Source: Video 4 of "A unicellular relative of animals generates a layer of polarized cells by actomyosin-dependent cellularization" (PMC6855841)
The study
The authors examine how S. arctica, an ichthyosporean and close unicellular relative of animals, divides its coenocyte (one large, walled cell with many nuclei) into individual cells. They use live and fixed imaging, gene expression over time and drugs against the cytoskeleton.

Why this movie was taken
It is part of the basic description of the plasma membrane during cellularization; no inhibitor treatment is mentioned for this movie. Live cells from a synchronized culture were grown at 12°C in marine broth, and the lipid dye FM4-64 (10 µM), which labels plasma membrane, was added after about 58 h. Epifluorescence microscopy, 40x air objective. Three panels, labelled in the frames: Bright Field (left), Middle Section (centre) and Top View (right); the two grey-on-black panels appear to be FM4-64 fluorescence at two focal levels. The printed clock runs from 00:00 to 09:30, most likely hours:minutes; about 115 distinct frames fits the 5 min interval given for the related figure. Scale bar 50 µm.

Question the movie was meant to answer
Does the membrane dye signal change during cellularization, when and where, and what shapes does it outline?

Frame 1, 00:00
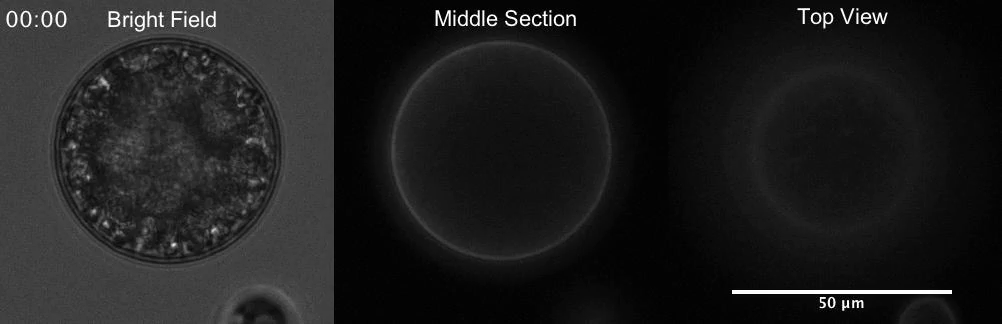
This is a single *S. arctica* coenocyte, one walled cell about 50 µm across that has grown by dividing its nuclei without dividing its cytoplasm. In other work, the nuclei of mature coenocytes lie spaced out in a cortical layer beneath the plasma membrane (PMC13710129). To make separate cells, that membrane must eventually reach inward between the nuclei, which takes a lot of new surface, probably supplied by vesicle traffic and shaped by cortical actin and myosin.

FM4-64 reports on this because it fluoresces when inserted in lipid and crosses membranes poorly, so it mainly marks membrane that the outside medium can reach, plus anything later endocytosed. The movie asks when that surface changes and what it outlines.

At present the coenocyte appears undivided. The mid-plane dye forms one thin, weak, smooth ring at the periphery, with no inward folds and a dark interior, and the top focal level shows only a diffuse halo with no cell outlines. In bright field, refractile granules, probably lipid droplets or other stores, crowd the periphery around a more uniform centre. That centre could be a vacuole, although large vacuoles are described as uncommon in this species under similar culture (PMC6013282). The weak rim probably means little accessible membrane, though dye still crossing the wall could also keep it dim. Nuclei and actin are unlabelled here.

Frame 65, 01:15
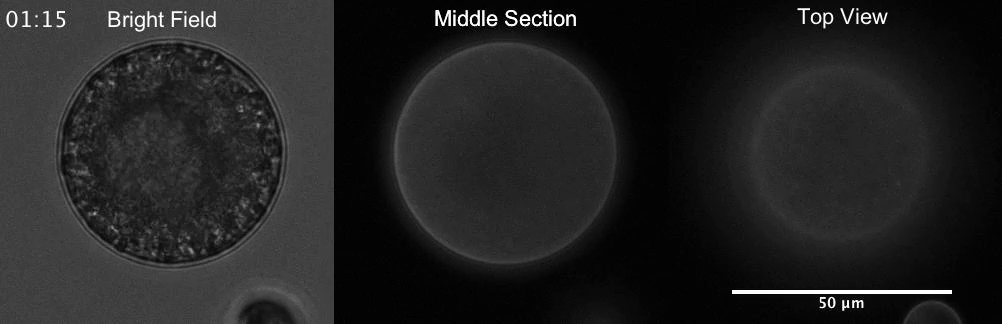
The coenocyte is still one undivided cell, but it is slowly accumulating dye signal. The FM4-64 haze across its mid-plane rises steadily over the 75 minutes, and the cap seen at the top focal level brightens in parallel, while the peripheral ring stays thin and smooth and stands out less from the interior. No folds or cell outlines appear, so this is not yet visible membrane ingrowth.

Dye is probably still loading through the wall into the plasma membrane, with some perhaps carried inward by endocytosis. Epifluorescence also adds blur from the membrane above and below, so the haze cannot be assigned to internal membrane.

In bright field, the coarse refractile clusters give way to finer granules in a broader, more even cortical band around a paler centre. This suggests that the cortical cytoplasm is reorganizing, perhaps as stores and organelles redistribute before division, though a small focus shift could contribute.

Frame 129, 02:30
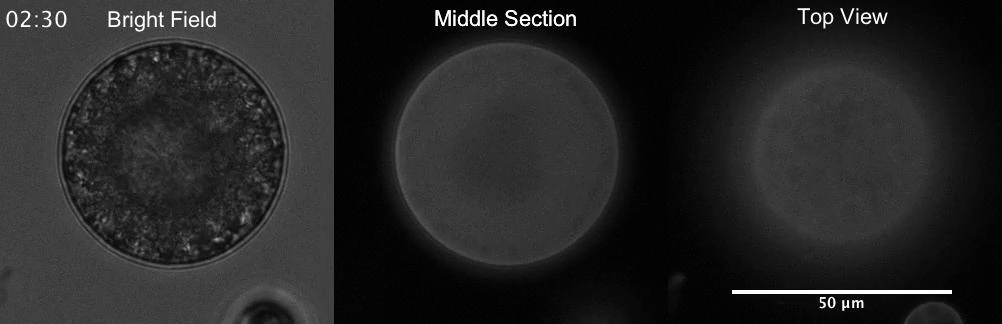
The coenocyte remains undivided, but FM4-64 is now probably reaching membranes inside its cytoplasm. The mid-plane signal keeps rising gradually, and a darker centre becomes clearer by 02:30, surrounded by a broad, brighter outer zone. That dark core roughly matches the paler centre in bright field, as expected if a vacuole poor in membrane sits inside a thick layer of cytoplasm full of vesicles and organelles. This weakens my earlier view that the haze could be mostly blur from above and below, although blur still contributes. Slow endocytosis or dye leaking across the plasma membrane could both load that layer.

At the top focal level, the cap brightens and turns faintly mottled late in the interval. The darker patches could be nuclei or droplets excluding dye beneath the membrane, but they are too weak to identify and do not outline cells. The peripheral ring stays smooth, without inward folds, so the rising signal still precedes any visible partitioning.

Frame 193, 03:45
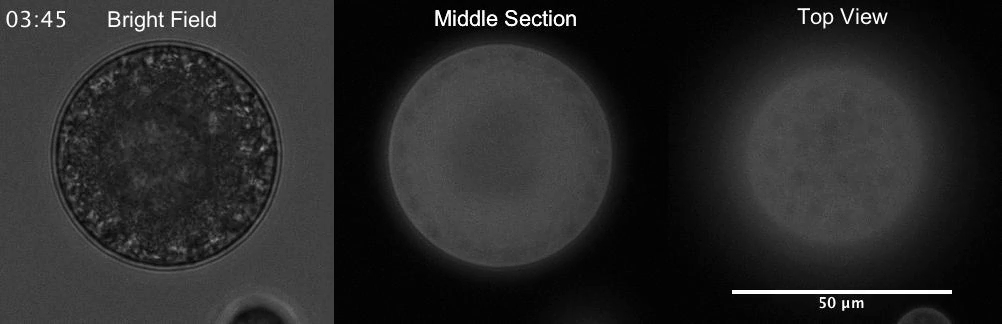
The coenocyte is still undivided, but its cortex now shows an orderly arrangement of dye-excluding bodies, probably its nuclei. At the top focal level, the faint mottling sharpens from about 03:05 into discrete, roughly round dark spots, a few micrometres across and spaced apart. By 03:20 to 03:45, similar dark patches lie just beneath the rim in the mid-plane. This placement fits the cortical nuclei known from other work and strengthens the nuclear reading over scattered droplets, though without a DNA label droplets remain possible.

The spots probably emerge because the surrounding cytoplasm keeps gaining FM4-64, so excluded volumes stand out; they need not have just moved there. The outer cytoplasm brightens gradually around a persistent dark core, and the plasma membrane ring now barely exceeds it, consistent with continued dye entry into internal membranes. With no bright lines between spots and no inward folds, membrane ingrowth is not yet visible.

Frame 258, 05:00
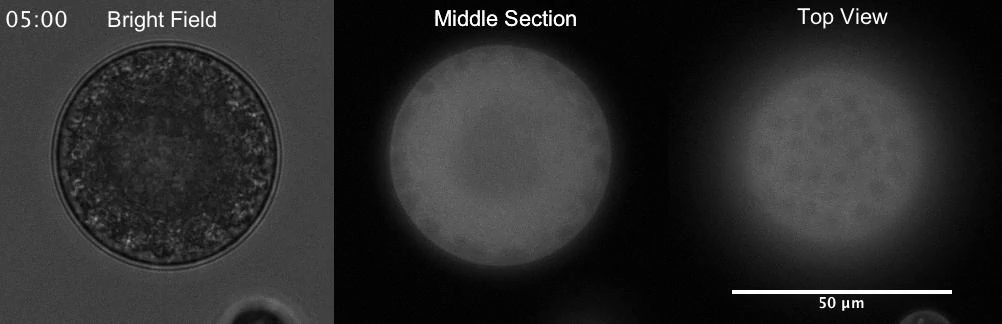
The coenocyte has still not partitioned, but the bodies in its cortex, probably nuclei, shift position late in the interval. Until about 04:50, some twenty of them on the cap hold their places to within about 0.7 µm per ten minutes, near the limit of what can be located. Between 04:50 and 05:00 they move more, typically by 1-2 µm and not all in one direction, so the coenocyte is not simply turning. Their number does not double, which argues against a synchronous round of nuclear division. Cortical microtubules may be repositioning them; in this species microtubules keep the nuclei evenly spaced (PMC13710129), but none are labelled here.

The bodies are about 2.5-3 µm across, lie roughly 5 µm from their nearest neighbour, and have matching dark patches just under the rim in the mid-plane. Regions that exclude FM4-64 have been used as nuclei in other *S. arctica* coenocytes (PMC13710129), which strengthens that reading over droplets.

The FM4-64 signal in the surrounding cytoplasm rises by about a quarter over these 75 minutes, with no sudden step, and the dim core keeps a radius of about 9 µm. No bright lines separate the bodies and no folds leave the smooth periphery. The rise therefore still reports loading of existing membranes, probably internal ones, rather than visible plasma membrane ingrowth.

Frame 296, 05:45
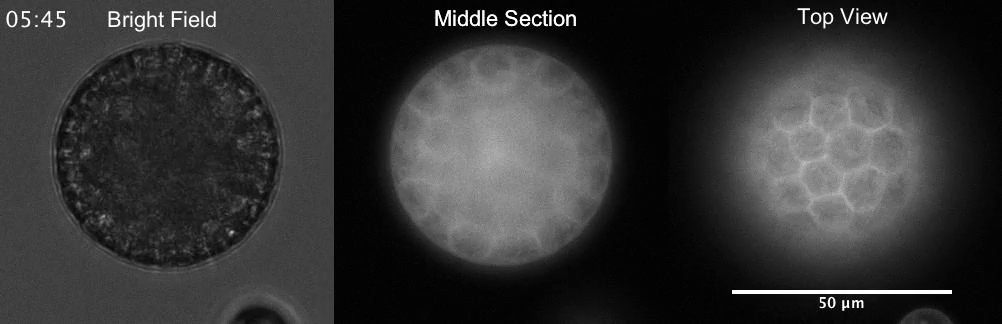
The coenocyte is now cellularizing: its plasma membrane folds inward between the probable nuclei, divides the cytoplasm into columns, and the new layer then abruptly breaks its order. At 05:05 short FM4-64-bright furrows enter from the rim while an incomplete network appears on the cap. Several large territories at 05:10 to 05:15 hold more than one dark body and are split by further membrane, until by 05:20 the network is nearly closed and most polygons hold about one. In other coenocytes, too, furrows form between nuclei (PMC13710129).

In the mid-plane the furrows run radially, and the bright front ahead of the dark core lies about 10 µm deep at 05:15 and 14 µm at 05:20, advancing close to 1 µm per minute. Radial striations appear in bright field too. The core shrinks and is gone by 05:30, leaving a bright centre where the membranes probably converge; what filled the core is unknown. Vesicle delivery and actomyosin probably power this, since blocking either disrupts furrowing in this species (PMC13710129), but neither is labelled here.

Between 05:25 and 05:35, as the core closes, the cap's mosaic changes beyond recognition from one image to the next. This matches the "Flip", in which cells of the closed layer rapidly detach from one another (PMC13710129). By 05:45 a new, steadier pattern has formed, with rounded peripheral compartments and cap outlines widened from about 7 to about 9 µm. Fewer cells now fit on the cap, so some have probably moved inward; complete separation is not yet shown.

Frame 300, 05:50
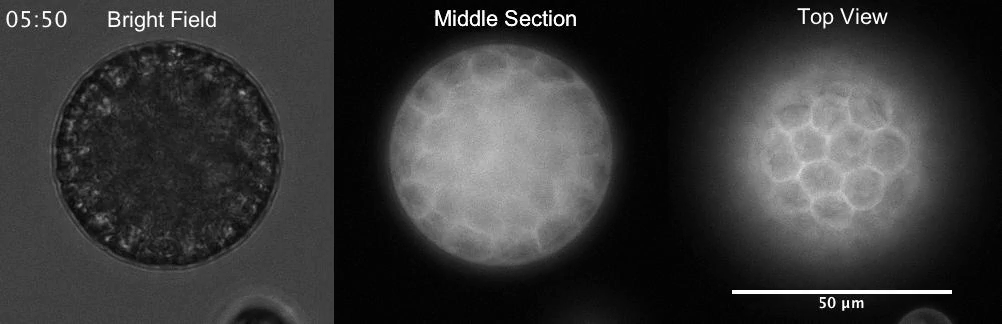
The new cells are probably rounding up and packing against one another as their pattern settles, while the FM4-64 signal takes a further step upward. On the cap, most polygons keep their positions and neighbours over these five minutes. Their outlines become rounder, and the borders look somewhat brighter and broader. This fits each cell pulling in its own surface, probably under cortical actomyosin tension, rather than new furrows subdividing the cortex, though neither actin nor myosin is labelled.

In the mid-plane, the signal rises by roughly a tenth across the interior, and the bright spot at the centre merges into a broad, even glow. Dye probably gains easier access to the new membranes as gaps open between cells, though brightness alone cannot show how much membrane there is. Rounded darker compartments persist along the rim, and a few fainter ones now appear deeper. Some cells may be shifting inward, but blur from overlapping membranes could mimic that. The granules in bright field have also lost some of their radial order, which supports rearrangement. Whether the inner ends of the cells have sealed remains unresolved.

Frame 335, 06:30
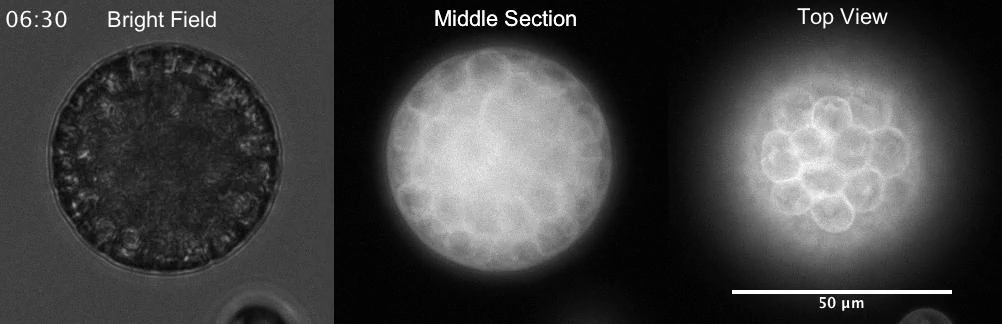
The new cells are rounding into separate bodies, and the whole walled cluster begins to swell. On the cap, about a dozen cells keep their neighbours while their straight shared borders gradually bow into convex arcs, some overlapping. Tension in each cell's cortex, probably actomyosin, may now be outcompeting adhesion between neighbours. No new furrows subdivide these cells, so the division pattern was set earlier.

The cluster's diameter, close to 50 µm at 05:50, gains about 1 µm by 06:30. Loosely packed round cells need more room than a closed layer, and water uptake by the cells or the spaces between them could add to this; the movie does not separate these.

In the mid-plane, a second row of rounded compartments becomes clearer inside the rim, and a curved membrane emerges deep in the interior from about 06:15. This strengthens the earlier suggestion that cells occupy deeper positions, although whether they moved there or simply became resolvable is uncertain, and blur persists. Bright-field granules now gather in cell-sized packets, supporting separation of the cytoplasm.

FM4-64 keeps rising gradually, probably as dye reaches the clefts between cells. The cells remain together within the wall; complete sealing is likely but unproven.

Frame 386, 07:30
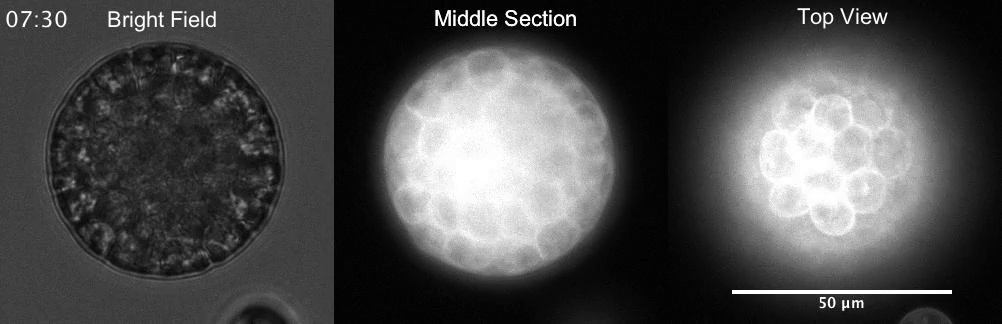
The young cells hold their places as rounded, packed bodies, while the walled cluster keeps swelling and FM4-64 keeps building up among them. On the cap, roughly a dozen cells keep their neighbours throughout the hour and no new furrows cross them, so the early burst of partitioning and rearrangement has given way to a slow phase. The cluster nevertheless widens by roughly another 1-1.5 µm, to about 52-53 µm, and its outline becomes less smooth as rounded cells probably press against the wall.

In the mid-plane, a second tier of rounded compartments inside the peripheral row gains clearer, nearly complete outlines. Bright field supports this, with cell-sized granular packets now lying farther inward. Cells therefore probably occupy several depths, though I see none migrating inward.

The dye rises gradually until about 07:00, then somewhat faster, most strongly in an off-centre interior region that is saturated by 07:30, hiding any membranes there. Dye is probably reaching membrane-lined clefts or leftover central membrane, with endocytosis possibly adding more; overlapping cells also sum their light. Dark cell interiors beside bright borders favour separate cells, but inner sealing remains unproven. The wall still holds the cluster together, with no release.

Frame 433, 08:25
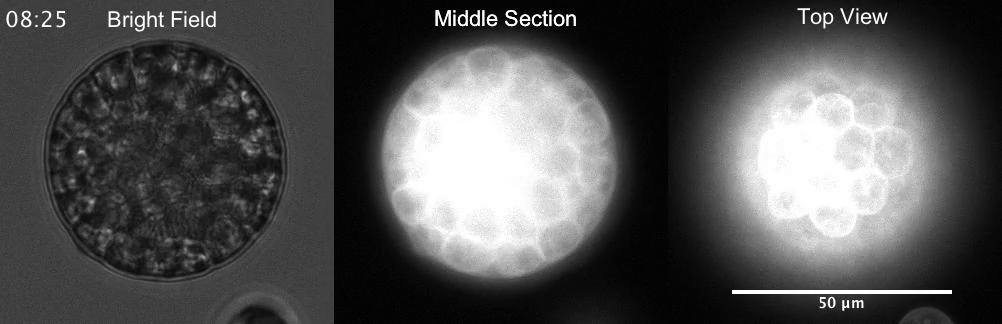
The young cells remain packed within the wall with no visible release, while the whole cluster goes on swelling. Over these 55 minutes its diameter rises gradually by about 1 µm, to 53-54 µm. It was 50 µm when the cells first rounded up, so the body has gained roughly a fifth to a quarter in volume. Rounded cells taking more room, or water uptake by the cells or the spaces between them, could stretch or strain the wall; pressure itself is not measured. The outline also stays gently scalloped, as if individual cells push against the wall.

On the cap, the cells that stay resolvable keep their neighbours and none is crossed by a new furrow, so partitioning appears finished at this surface. In bright field, granular packets now extend across much of the former uniform centre, supporting cells at several depths.

The FM4-64 signal still climbs. The saturated interior spreads outward and part of the cap saturates too, so membranes there, and the true rate of the rise, can no longer be read. Dye probably keeps filling membranes lining the clefts between cells. Small bright spots inside a few cap cells could be endocytosed membrane, though folds or overlapping cells would look similar. Inner sealing remains unproven.

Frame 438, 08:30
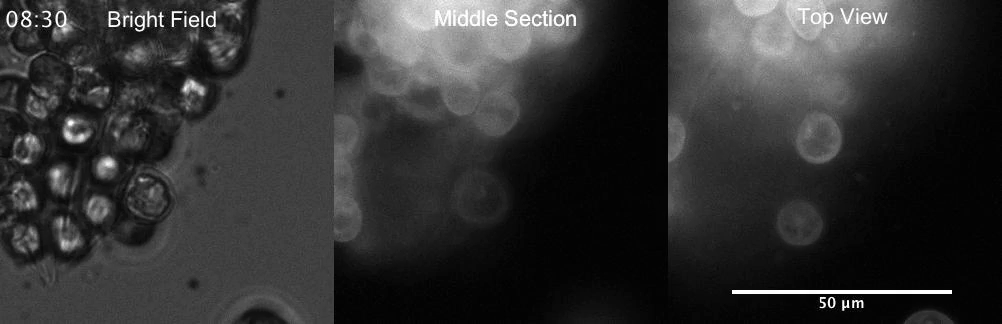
The coenocyte has burst and released its daughters: within one five-minute interval the single round body is replaced by a spreading mass of separate, roughly 10 µm cells. A neighbouring body at the edge of the field stays put, so this is real expulsion rather than a shift of view. The wall probably gave way abruptly. The preceding gradual swelling makes strain from the packed, rounding cells a plausible cause, but enzymatic weakening could contribute and neither is tested here. The opening itself fell between frames. Among the released cells, a few fine lines converging to a tip in bright field are probably the first exposed part of the emptied, collapsed wall; another coenocyte in this study, without the dye, leaves a similar pleated bag.

Inner sealing, unproven until now, is well supported: isolated cells show continuous FM4-64 rims and stay round and intact in bright field, with refractile contents inside. Single cells are only weakly fluorescent, while the dense clump remains bright. The earlier saturation was therefore probably due largely to many stacked membranes and dye-filled clefts, more than to heavy uptake by each cell. Many cells still cling together, so adhesion or residual material may hold them.

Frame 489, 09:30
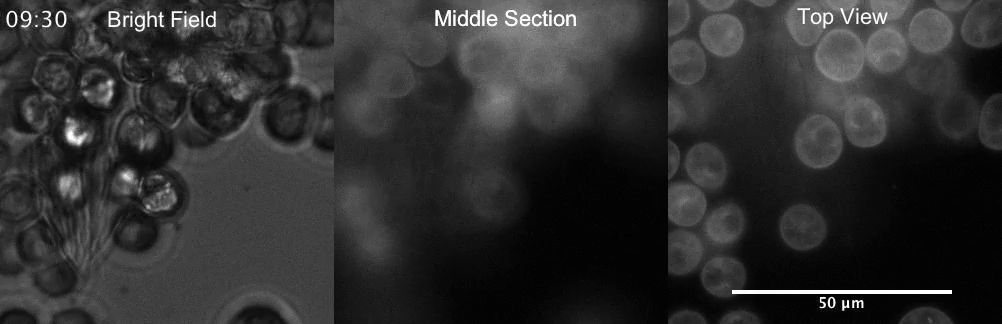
The released daughter cells are now spreading apart as independent cells, slowly compared with the sudden burst. Over the hour the brightly fluorescent clump thins and dims, and more separate cells come into focus at the Top View level while the mid-plane blurs. Cells are probably drifting and settling toward that level. A few stay in place throughout, so this looks like passive loosening of adhesions rather than swimming.

Each resolved cell keeps a continuous FM4-64 rim and its roughly 10 µm size, with no new furrows, consistent with completed cellularization. Weak internal patches beside darker areas suggest that some dye has reached internal membranes, probably by endocytosis, around dye-excluding nuclei, vacuoles or droplets.

As cells leave, bright field exposes more of the pleated fan of fine lines, which has little dye signal and tapers to a tip. It is probably the collapsed, membrane-poor wall, which stays where it is while the cells drift off.

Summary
A coenocyte makes cells by extending its plasma membrane inward until one cytoplasm becomes many. In other work, the nuclei sit beneath that membrane and furrows form between them (PMC13710129). Here, one undivided coenocyte took up FM4-64 slowly for five hours, first at a smooth rim, then across the cytoplasm around a darker core. Spaced dye-excluding bodies, probably nuclei, became distinct in the cortex by about 03:05 and shifted by 1-2 µm just before 05:00.

From 05:05 to 05:30, furrows grew inward at close to 1 µm per minute, the surface network closed into polygons and the dark core disappeared. As it closed, between 05:25 and 05:35, the surface pattern broke up abruptly, matching the "Flip" in which the closed layer's cells detach from one another. From 05:45 the cells kept their neighbours and rounded up at several apparent depths, while the cluster swelled from 50 to 53-54 µm by 08:25. Between 08:25 and 08:30 it burst, releasing separate cells about 10 µm across, which spread apart until 09:30. Vesicle supply and actomyosin force probably drive the furrows, and swelling or wall weakening the burst, but none of these was labelled or tested here.

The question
The movie answers clearly that the dye signal changes, and partly where the new membrane forms. FM4-64 marks a smooth rim at 00:00 and a diffuse cytoplasmic haze at 03:45. From 05:05 to 05:30 it outlines radial furrows entering from the periphery in the mid-plane and polygons on the cap. After the abrupt rearrangement it outlines rounder compartments by 05:50, packed round cells by 07:30 and separate cells at 09:30. The order supports invagination from the surface. Inner closure was hidden by blur and saturation, so its exact timing is unknown. Brightness mixes dye loading, endocytosis and stacked membranes, so it does not measure membrane growth.

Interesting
1. The dye-excluding bodies are spaced across the cortex about two hours before furrows appear, and early territories holding more than one are split until most hold about one. They are very probably nuclei, as in other FM4-64 imaging of this species, where microtubules space the nuclei and so position the furrows (PMC13710129). Their late shift is clear, its cause is not. Imaging nuclear and microtubule markers with FM4-64 would show whether nuclei are pulled into place just before furrowing.

2. The dark core disappears by 05:30, as furrows converge and the surface pattern breaks up. Closing the inner ends may release the cells from a tensed layer, or a central compartment may be displaced. The coincidence is clear within about five minutes, the cause is not. A membrane marker and a fluid-phase tracer, imaged confocally at short intervals, would separate these.

3. Release takes no more than five minutes, almost three hours after the break-up, and follows gradual swelling of about 6-8% in diameter. It apparently leaves a pleated, dye-poor wall. An unstained coenocyte in the same study also swells before release and leaves a pleated bag, so the dye is unlikely to cause this. This suggests that packing or osmotic pressure strains the wall, perhaps helped by wall digestion. Wall staining, osmotic shifts and wall-enzyme inhibitors could test it.

